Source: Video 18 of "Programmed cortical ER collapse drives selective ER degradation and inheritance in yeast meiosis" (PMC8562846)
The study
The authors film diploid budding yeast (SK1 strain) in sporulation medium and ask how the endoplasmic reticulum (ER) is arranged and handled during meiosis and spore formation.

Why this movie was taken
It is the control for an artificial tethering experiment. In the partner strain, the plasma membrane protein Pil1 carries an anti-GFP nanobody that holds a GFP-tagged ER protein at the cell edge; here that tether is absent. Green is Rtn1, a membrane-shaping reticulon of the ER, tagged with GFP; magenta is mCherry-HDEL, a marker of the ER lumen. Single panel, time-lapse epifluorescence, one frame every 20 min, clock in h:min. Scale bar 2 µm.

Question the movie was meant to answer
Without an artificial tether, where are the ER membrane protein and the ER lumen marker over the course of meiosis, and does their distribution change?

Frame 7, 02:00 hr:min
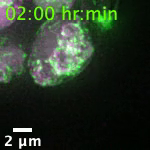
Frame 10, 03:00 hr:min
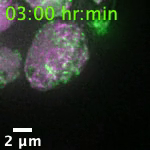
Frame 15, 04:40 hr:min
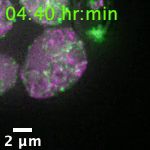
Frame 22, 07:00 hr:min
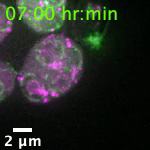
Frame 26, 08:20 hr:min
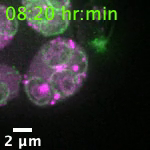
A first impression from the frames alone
HDEL-rich, GFP-poor patches form at the mother cortex hours before lysis. Seen: after most cortical ER has withdrawn, lumen-marker-rich patches with little GFP line parts of the cell edge from about 03:40-04:20, and thin HDEL lines and spots remain there to 06:40. GFP spots occupy other stretches of the same edge. Established knowledge: reticulons prefer curved membrane, so sheets or swollen ER would carry little of them. Inference: the ER left outside spores may differ in composition from the collapsed ER, for example as reticulon-poor cisternae, so membrane and luminal contents could be abandoned unequally. Because this precedes apparent lysis, mCherry's protease resistance alone does not explain it.

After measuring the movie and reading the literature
Leftover cell-edge ER may lack its tubule-shaping protein
In the one spore-forming yeast cell that could be measured, after most of the endoplasmic reticulum had left the cell edge, the marker of its interior and the tubule-shaping protein Rtn1 mostly brightened at different spots along that edge for about three hours; whether the spots rich in interior marker are really endoplasmic reticulum is untested.

The decisive tests, an ER membrane marker and a vacuole marker in the same cell, swapped fluorophores and more cells, cannot be run on these files. The claim rests on 1 of 1 untethered Rtn1 cell measured.

Before collapse, cortical ER carries Rtn1 and the lumen marker together: along the edge they correlate at 0.80-0.91. The ER then leaves the plasma membrane, as the authors describe, and a minority stays on the mother cortex, where it will be destroyed. The question is whether what stays is ordinary ER.

In this cell the two markers part company. From about 03:40 a lumen-rich stretch builds on the right flank: red rises from 87 to 125 while green falls from 86 to 71, and its bright pixels reach about 160 against 100 in the vacuole lobe. Green dots mark other parts of the edge. Over frames 12-21 the patterns correlate at 0.20, or about zero after binning, although each repeats itself 20 minutes later at about 0.7. In one untethered Scs2 cell the edge correlation is 0.71, and in one tethered Rtn1 cell it falls from about 0.6 to 0.39; the Scs2 trace was not checked by overlay, and the controls were not binned.

Several measurements limit this. Band maxima still correlate at 0.30-0.57, the mismatch begins by frame 9, and the interior correlation weakens in frames 19-21. The patch is GFP-poor, not GFP-free. It has faded by 06:40, contrary to the first reader, and the lower-pole arc resembles vacuole until frame 18. At about 07:00 green edge dots disappear and red puncta brighten, probably vacuole lysis (inferred; the tethered strain does the same). The patches precede this by about three hours, but later magenta puncta say nothing about composition.

The best reading, at about 40%, is that retained cortical ER includes reticulon-poor, lumen-rich pieces. Established knowledge that reticulons favour curved tubules makes cisternae plausible, but shape and cause are untested. mCherry in small vacuoles, endosomes or autophagic bodies, or spore ER projected onto the edge in a three-slice maximum projection, remain serious rivals.

The printed figure of this cell (Fig. 4D) confirms Rtn1 but ends at +60 min, before the patches; Figs. 2, S2 and S4 show retained islands without this comparison. The Discussion lists HDEL and reticulons as each present in both pools. The nearest paper opened shows curvature-based sorting in vegetative cortical ER (PMC6863393). What is left as new is one cell's post-collapse mismatch at the meiotic mother edge.

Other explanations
1. mCherry in vacuole pockets, endosomes or autophagic bodies (about 33%). For: vacuole lobe is diffusely magenta, the lower-pole arc matches it until frame 18, ER autophagy is strong at this stage. Against: the flank patch's bright pixels are about 1.6 times the lobe. No marker tests this. 
2. Spore or prospore ER pressed against the edge and merged by the projection (about 17%). For: spores fill much of the lower right half and nuclear rings are also red-rich; interior correlation weakens too. Against: the patch lies at the outermost edge. 
3. Early GFP breakdown or quenching (about 7% as sole cause before frame 21). For: edge green dots vanish and red puncta brighten at frames 21-22; in V19 tethered Rtn1 vanishes between frames 21 and 24 while red puncta remain, probably vacuole lysis by inference from the paper's timing. Against: other green edge dots persist about 3 h alongside the patches. 
4. Shift, motion, noise or chroma compression (about 3%). For: green rim extends up to 1.22 px further out. Against: shift direction varies, patterns persist 20 min, pre-collapse r is 0.80-0.91, mismatch survives 2x2 binning.

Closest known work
Nearest opened: PMC6863393 (Hoffmann 2019; opened by passages). Vegetative yeast: cortical ER-PM contacts differ in proteins and curvature (Tcb3 mostly tubular; Scs2 and Ist2 often on sheets); without Rtn1 and Yop1, Tcb3 and Sec63 occupy separate cortical pools. Same: curvature-based sorting inside cortical ER. Left as new: a mismatch of Rtn1 and a lumen marker at the mother edge after meiotic collapse, in one cell. 
PMC8562846 (source, opened): same cell and retained cortical ER; no such comparison. 
Not opened, abstracts only: PMC5358975 (yeast tubule-enriched ER proteins), PMC10373298 (Rtn4 density follows curvature). Six searches found no report of Rtn1-poor retained ER in meiosis; coverage is openly licensed papers only.

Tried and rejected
An edge-tracing run that latched onto the scale bar is discarded; earlier segmentations failed or merged neighbours. Rejected: duplication of V16 or V19; pixel noise; consistent channel shift; chroma subsampling as sole cause; ordinary vacuole lumen for the flank patch. Not rejected: vacuole lumen for the lower-pole arc before frame 18; other mCherry compartments for the flank patch. Continuity from flank patch to later bright puncta was not established. Lumen versus membrane amounts were not measured.

